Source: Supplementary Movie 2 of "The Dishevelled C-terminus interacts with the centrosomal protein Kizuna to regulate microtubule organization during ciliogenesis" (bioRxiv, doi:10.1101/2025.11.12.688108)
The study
The authors work mainly in Xenopus laevis embryos, lowering Kizuna with a morpholino (MO) and adding back Kizuna variants, to ask what it does in ciliated cells, including the mono-motile ciliated cells of the gastrocoel roof plate (GRP), the left-right organizer.

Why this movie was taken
It is live imaging of GRP cells at stage 20. MO was injected into the two dorsal marginal zone blastomeres at the 4-cell stage. Green is membrane-GFP, which labels cell membranes. Four labelled groups of three fields each: Control MO (top left), Kizuna MO (top right), Kizuna MO + WT rescue (wild-type Kizuna; bottom left) and Kizuna MO + ΔDsh rescue (bottom right; apparently the paper's Kizuna-ΔDvl, lacking amino acids 76-129, the Dishevelled-binding region). Red arrows were added by the authors, presumably marking the cilium in each field. The label in the frames says 20 ms per frame, but the caption says 100 ms, so the timing is uncertain. No scale is given.

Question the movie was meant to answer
What do the cilia of GRP cells look like, and how do they move, in each of the four conditions?

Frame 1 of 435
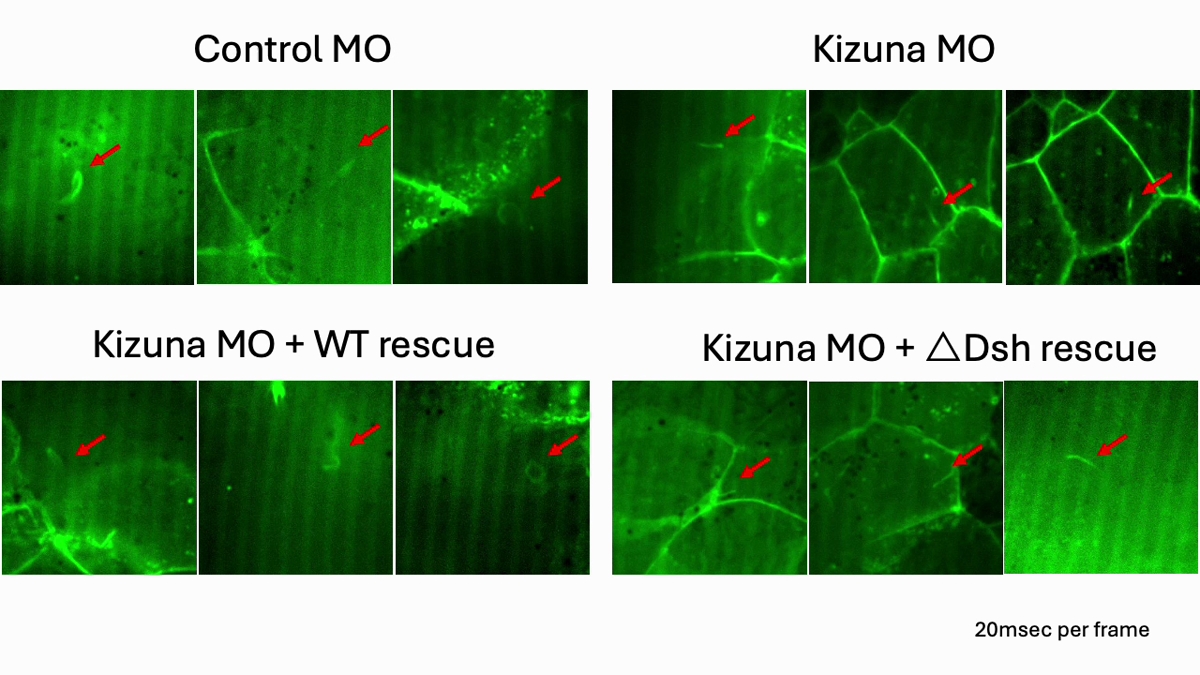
The gastrocoel roof plate is a ciliated epithelium in which each cell carries one motile cilium, built on a basal body derived from a centriole. From other work, dynein motors slide the axoneme's microtubules so that the cilium rotates. Because planar polarity signalling, which includes Dishevelled, places and tilts the cilium toward the cell's posterior, the rotation drives leftward fluid flow and helps set the left-right axis. The experiment asks whether these cilia need Kizuna, and whether Kizuna must bind Dishevelled to support them.

Cilia are present in all four conditions, so Kizuna knockdown has not abolished ciliogenesis in the cells shown; membrane-GFP outlines the ciliary membrane as well as the cell borders. Control cilia appear as a bright curved loop, a diffuse streak and a faint ring, and wild-type rescue cilia are similarly curled or smeared, as expected if they sweep round during the exposure, though defocus could also blur them. Kizuna-depleted cells bear thin cilia that look short, two of them close to a cell border. With ΔDsh, the cilia are slender, gently bent and mostly crisp, which hints at slower movement. One frame cannot establish beating, and without a scale or known tilt, apparent length is provisional.

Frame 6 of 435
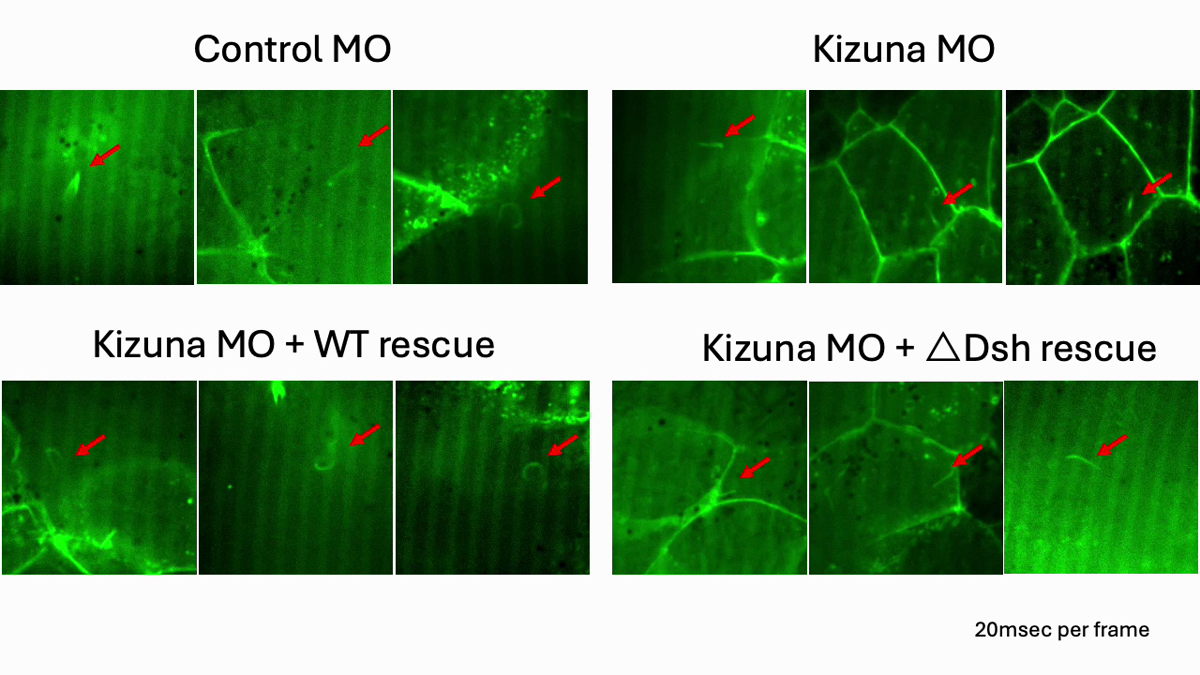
Control and wild-type-rescue cilia are actively changing shape, which fits dynein-driven bending of the axoneme. In controls, the curved loop has become a short, pointed wedge, the diffuse streak has resolved into a slender arc, and the ring has opened. Among wild-type-rescue cilia, one streak is now a small hook, another cilium has uncurled into a broader hook, and the ring is now an open arc. Cell borders stay in place, so tissue drift cannot explain this. The earlier blur and rings therefore probably came at least partly from motion.

Kizuna-depleted cilia change hardly at all: each keeps its place, direction and width, so nothing here shows an active beat. ΔDsh cilia likewely hold their position and gentle bend. This hints that Kizuna, and its binding to Dishevelled, matter for motion, but two time points could catch a beating cilium at the same phase, and they reveal neither frequency nor direction.

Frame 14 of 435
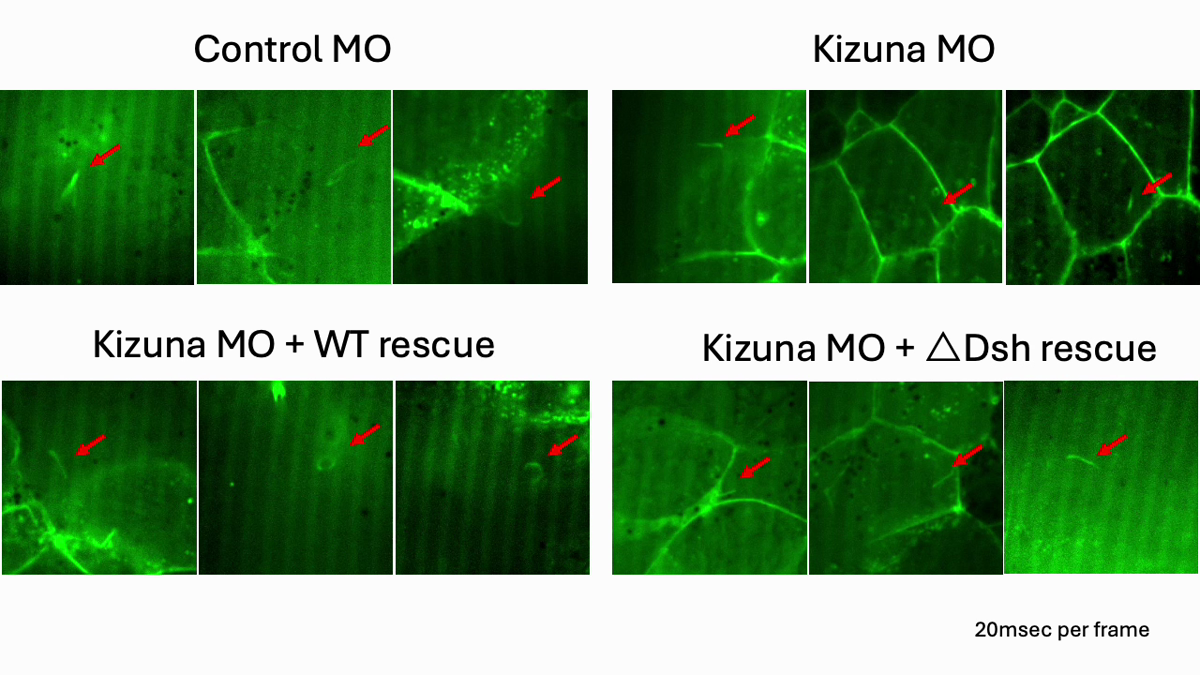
Control and wild-type-rescue cilia keep sweeping around fixed attachment sites. The first control wedge now looks like a forked rod, the second control arc has become a narrow loop, and the third is a shallow cup. In the wild-type rescue, one hook has straightened, another has curled into a compact loop, and the third has tightened. A fork or closed loop from a single cilium probably records several positions within one exposure. In other work, GRP cilia beat at about 20-25 Hz, so even 20 ms could span nearly half a cycle, and these images cannot give frequency or rotation direction.

Kizuna-depleted cilia retain the same position and orientation; only the first shows a trace of sideways wobble, of the order of 1-2% of its visible length and so close to the limit of measurement. The ΔDsh cilia are equally still, and the third keeps the same smooth bow. Both groups therefore look nearly immotile at this point, although viewing angle could hide movement toward or away from the viewer.

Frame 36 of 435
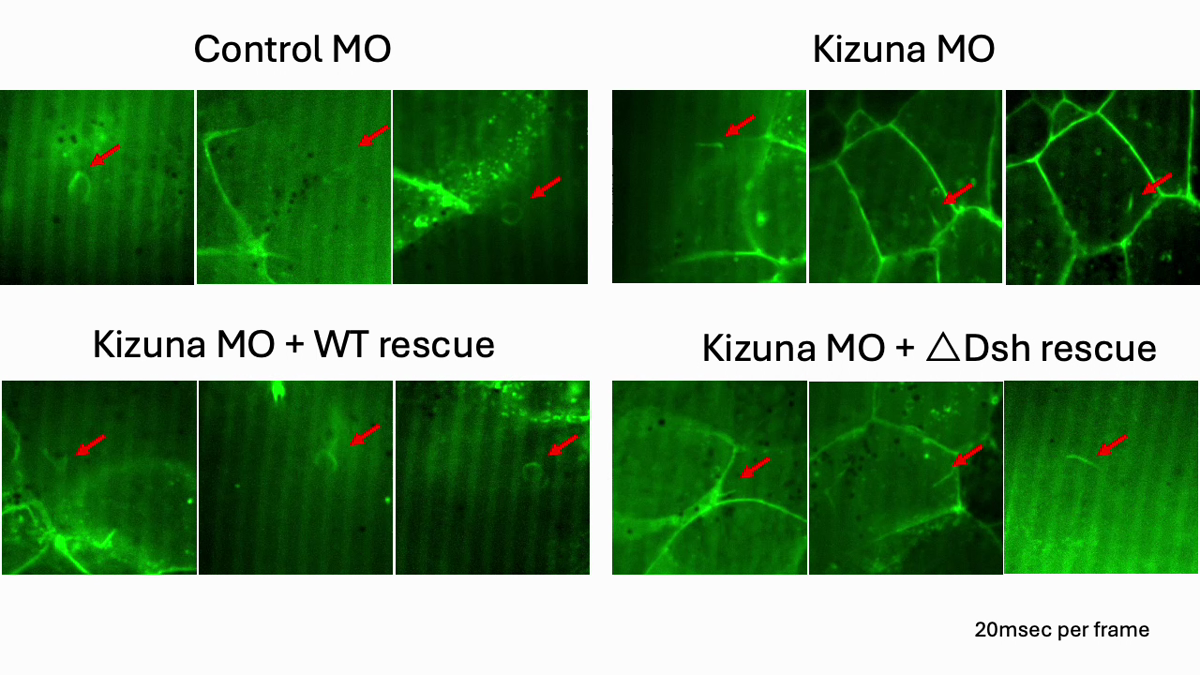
Control and wild-type-rescue cilia keep gyrating around anchored bases, and the third cilium in each group shows this best. The control cilium passes from a cup through a sideways arc to a nearly complete ring, while the rescued one alternates between open arcs and a ring of similar diameter. This suggests a bent axoneme carrying its tip around a rounded path, viewed partly end-on, although a ring may combine cilium curvature with motion blur. The second control cilium fades and returns, probably by swinging out of the focal plane. A round body appears beside the third rescued cilium and is soon gone from that spot; it may be drifting in the fluid, but does not establish directed flow.

Kizuna-depleted cilia hold their orientation and width across the whole interval, while control cilia in the same time pass through several different shapes. The ΔDsh cilia stay just as still, the third keeping its single shallow bow. With several successive images now agreeing, Dishevelled binding looks important for rotation rather than only for its full extent.

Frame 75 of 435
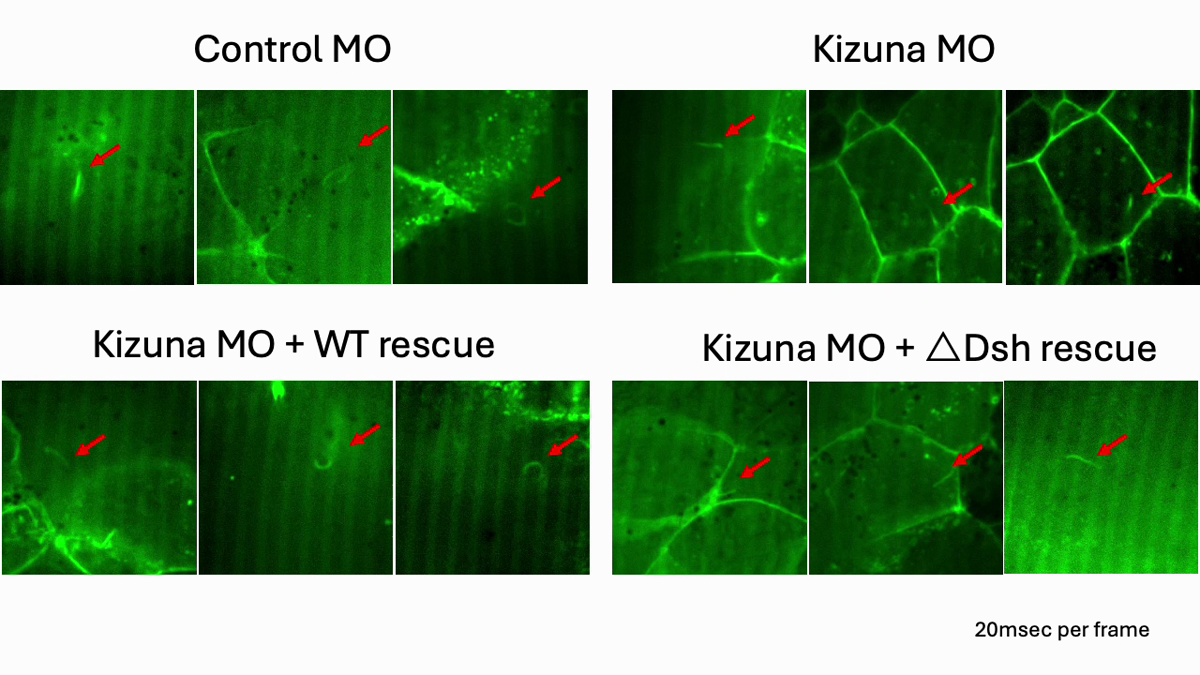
Control and wild-type-rescue cilia return repeatedly to similar shapes around the same attachment sites, which supports sustained cyclic beating. The first control cilium alternates between loop and narrow rod, the second appears as an arc, fades and returns as a slender loop, and the third again passes between cup and ring. The second wild-type-rescue cilium closes briefly, then reopens into a hook. In that same field a bright body well away from the cilium comes in from the field's edge, turns through about half a loop and heads back toward the edge. Such a curved path is what a swirling fluid would give, though the marked cilium is not at its centre, so a neighbour out of focus may drive it.

Kizuna-depleted cilia stay thin and fixed in orientation. Repeatedly catching them in one beat phase is now less likely, because rapid sweeping should also blur them. The third ΔDsh cilium keeps its bow, changing by about 1% of its visible length between images. In multiciliated frog cells, Dishevelled helps dock and orient basal bodies (PMC4221739); Kizuna binding could support that role here, but the movie cannot separate faulty anchoring from weaker axonemal force.

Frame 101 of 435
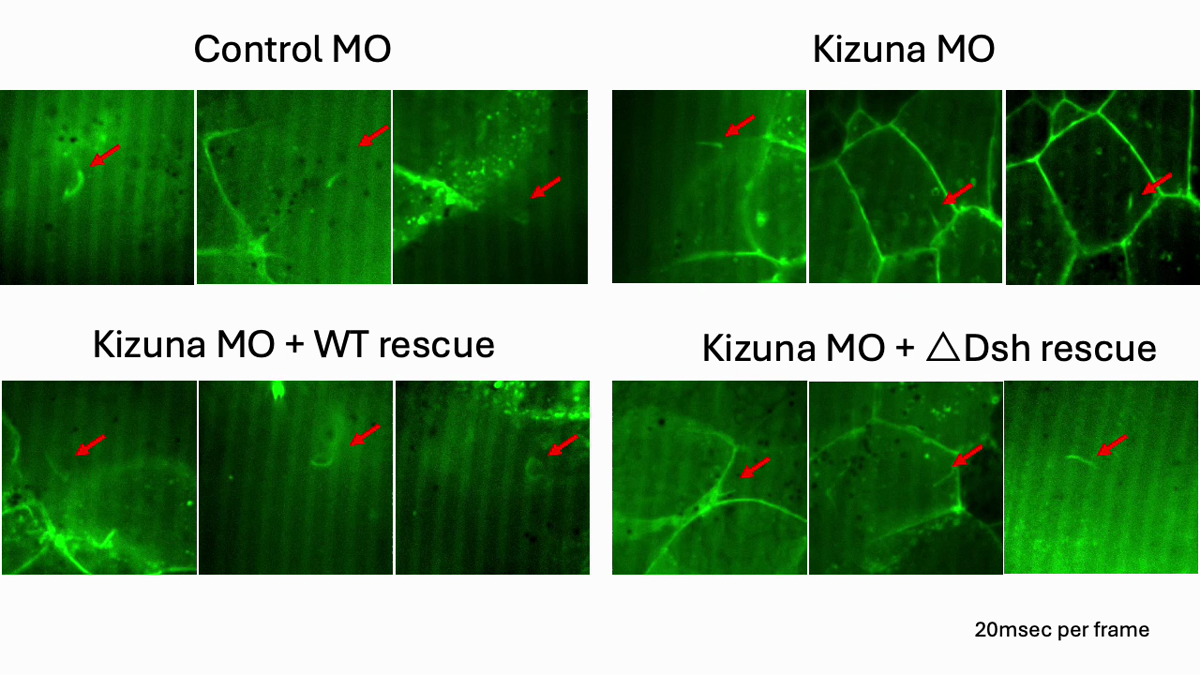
Control and wild-type-rescue cilia keep bending through changing three-dimensional shapes over fixed attachment sites. The first control cilium goes from a narrow rod to a curved hook, the second shortens from a slender loop to a compact hook, and the third opens from a ring into dim partial arcs. A gyrating cilium that tilts out of the focal plane would probably look like this, so the apparent shortening need not be a real loss of length. The second wild-type-rescue cilium passes between hooks and nearly closed loops, and the third shifts between open and nearly closed curls. The bright body in the second rescued field is briefly drawn out into a hook and a chevron, as expected if it is swept fast enough to move within one exposure.

Kizuna-depleted cilia stay thin and hold their orientation, and all three ΔDsh cilia barely move. Recovery with wild-type Kizuna argues against a morpholino off-target effect. The lack of such recovery with ΔDsh fits a need for Dishevelled binding, but poor expression or folding of the deletion protein could look the same.

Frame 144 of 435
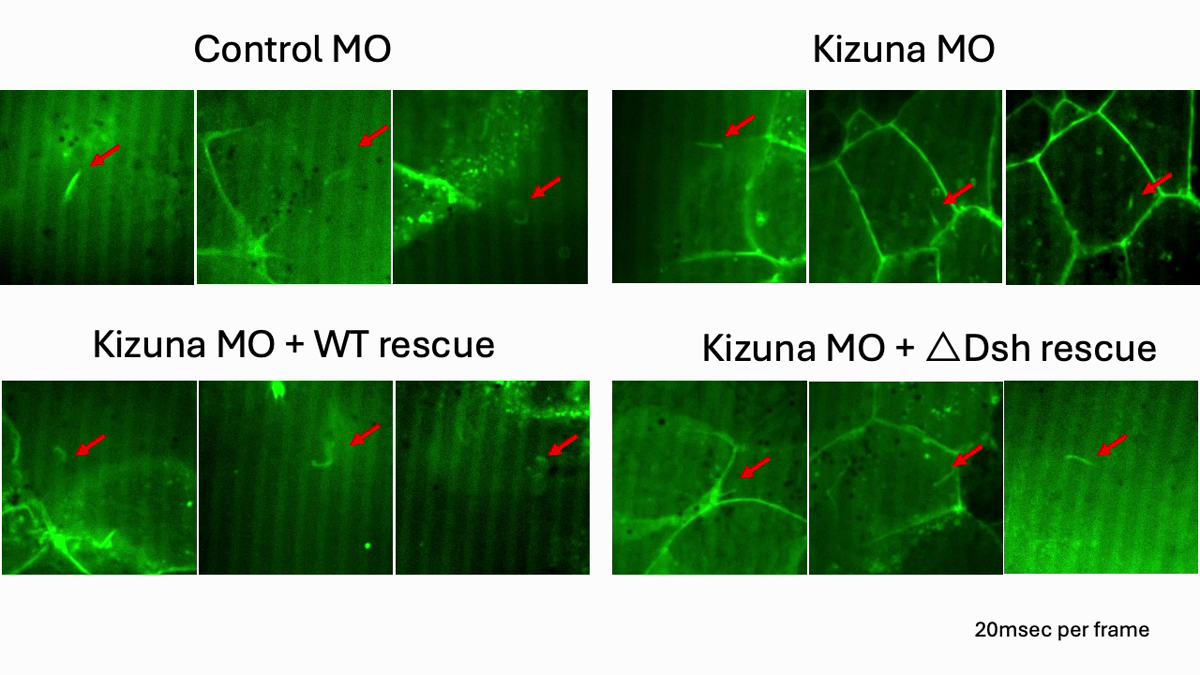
Fluid beside the third control cilium is probably moving: a round, ring-like body appears right next to it and is carried away over the later part of this interval, fast at first and then more slowly. The tissue in this field drifts too, but far more slowly, so drift cannot carry the body. Gyrating cilia could drive this, as they do in the normal GRP, but one body in a field with no marked body axis cannot show leftward flow. Two ring shapes sit side by side at the third wild-type-rescue cilium on two occasions; one is probably another drifting body, so some rings noted there earlier may not have been the cilium.

The second rescued cilium is clearer, going from hook to closed loop and back twice, which supports recovered cyclic bending. Control cilia likewise keep changing, the first from hook to slender rod.

Kizuna-depleted cilia keep their orientation, with only small changes in brightness. The third ΔDsh cilium stays a shallow bow, so wide rotation remains absent.

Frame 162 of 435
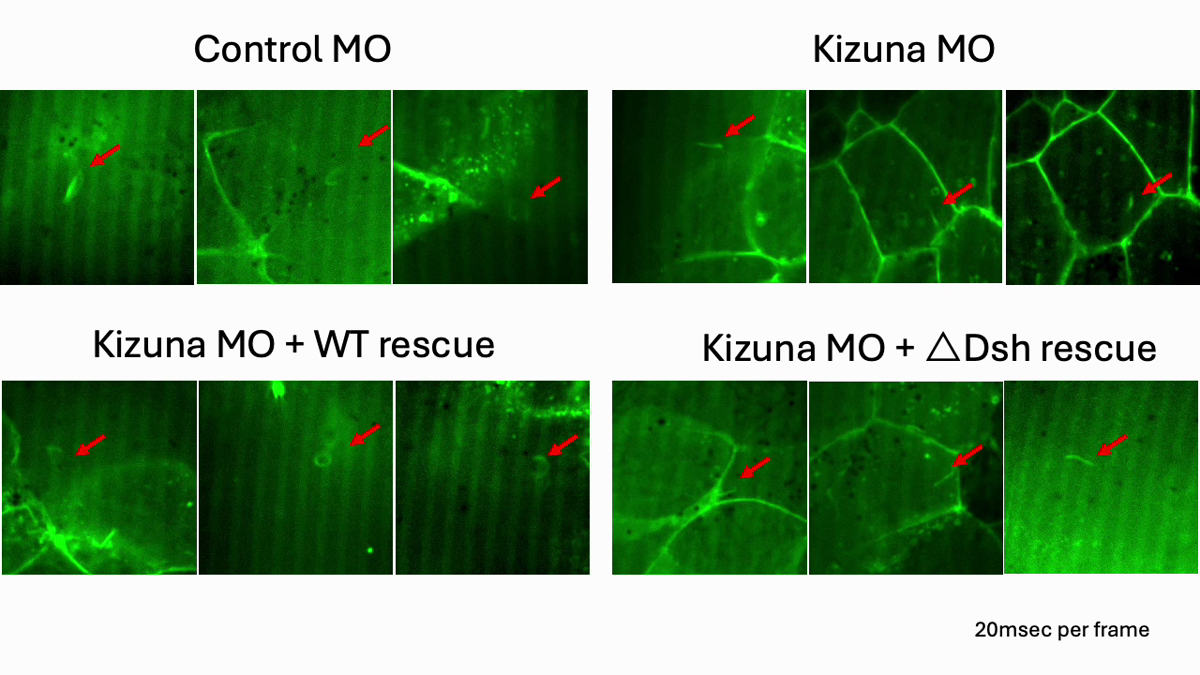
Control cilia keep sweeping through cone-like paths, seen best in the first one. Its narrow rod spreads into a faint fan, then narrows again to a rod. Across its many shapes one end is almost always in the same place, beside the bright patch of cell surface, while the other end ranges widely; the constant end is therefore probably the base, and the fan the range swept by the shaft within one exposure. The third control cilium shortens, reopens as a faint arc and dims, probably as it leaves focus.

The second wild-type-rescue cilium goes from a hook through a deep U to a compact ring, and the third alternates between rings and open arcs, so wild-type Kizuna still supports wide bending.

Kizuna-depleted and ΔDsh cilia stay thin and hold their orientation, with no sweep.

The round body near the third control cilium continues on its way: it hovers, then turns and begins to move back up alongside the cilium's far side. A path that bends around the cilium strengthens the case that fluid is being swirled there, although one body still shows no leftward flow.

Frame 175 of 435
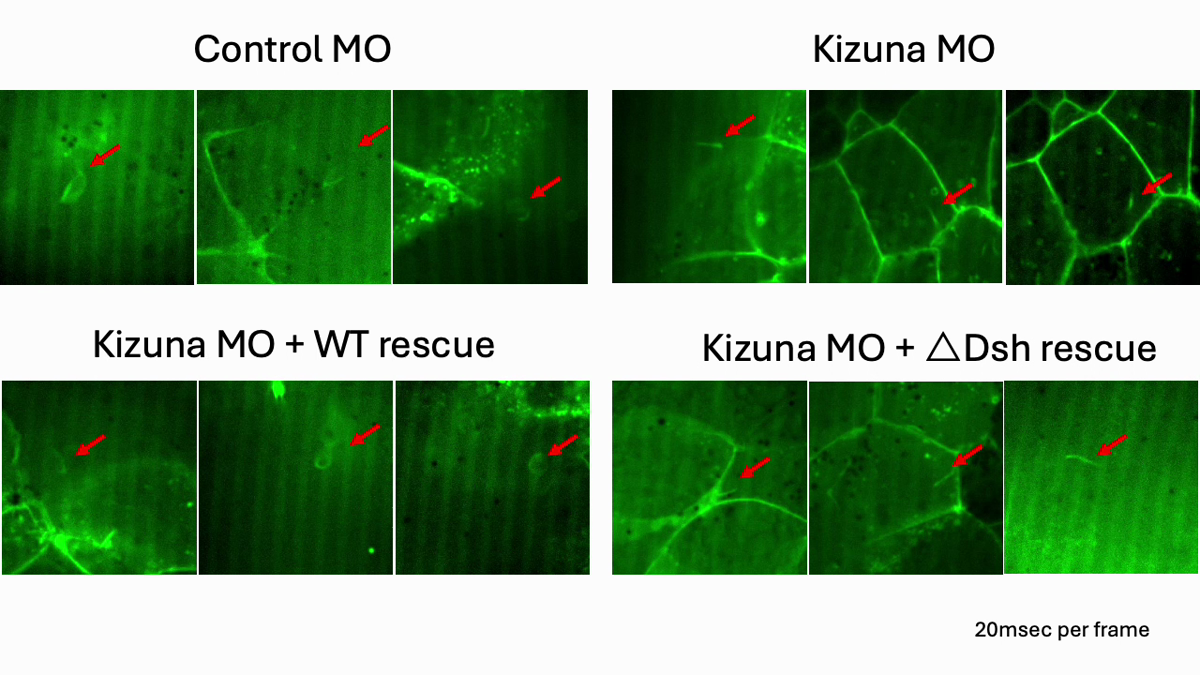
Control and wild-type-rescue cilia are still beating by wide, anchored sweeps. The first control cilium goes from rod to loop and back to a short rod, then opens into a broad teardrop. Its rim is brighter than its interior, as expected if a shaft tracing a cone is projected from the side, although a single curled cilium could look similar. The second wild-type-rescue cilium opens from a ring to a shallow hook and closes again. The third alternates between arc and ring before becoming a faint oval. Elsewhere in that field, a faint thin structure appears as a V, a line and then an arch; it is probably a second beating cilium, suggesting that recovery is not confined to the marked cell.

The round body beside the third control cilium keeps turning and now travels up its far side, so it is following a curve around the cilium rather than drifting straight away.

Kizuna-depleted cilia keep their orientation, and the third ΔDsh cilium stays a shallow bow without sweeping.

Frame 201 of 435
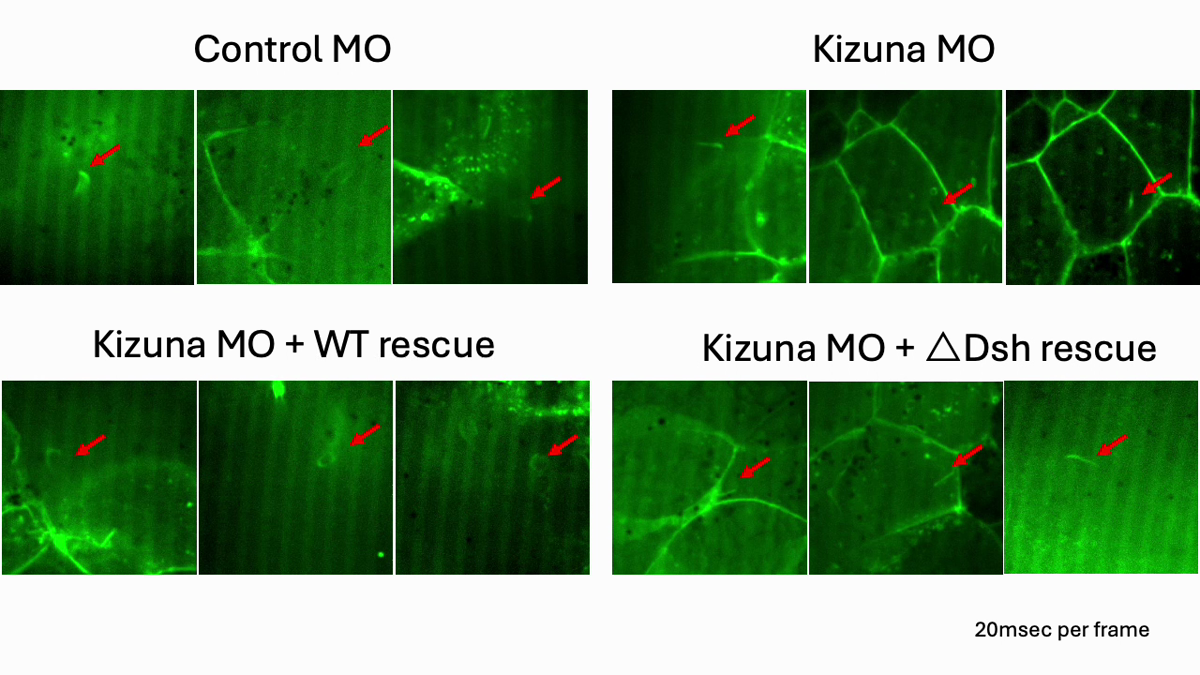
Control and wild-type-rescue cilia are still gyrating in three dimensions, so the part of each axoneme in focus keeps changing. The first control cilium narrows from the teardrop to a bright rod, then becomes a short, compact hook. Its shaft has probably tilted toward or away from the viewer, since a real loss of length this fast is implausible. The second control cilium sweeps through a run of clear, shallow arcs and only then dims to faint streaks, and the third goes from cup to dim spot. The round body near the third continues past the cilium's far side and leaves the clear view, having turned through roughly a quarter circle around it. A neighbouring cilium could not travel like this, so it is probably a free body carried by swirling fluid.

The first wild-type-rescue cilium, which has been changing shape throughout, now forms a clear open hook. The second passes between ring, hook and stacked arcs, and the faint neighbour of the third again changes between arch, line and oval, strengthening the case that it is another beating cilium.

Kizuna-depleted and ΔDsh cilia hold their orientation and shape.

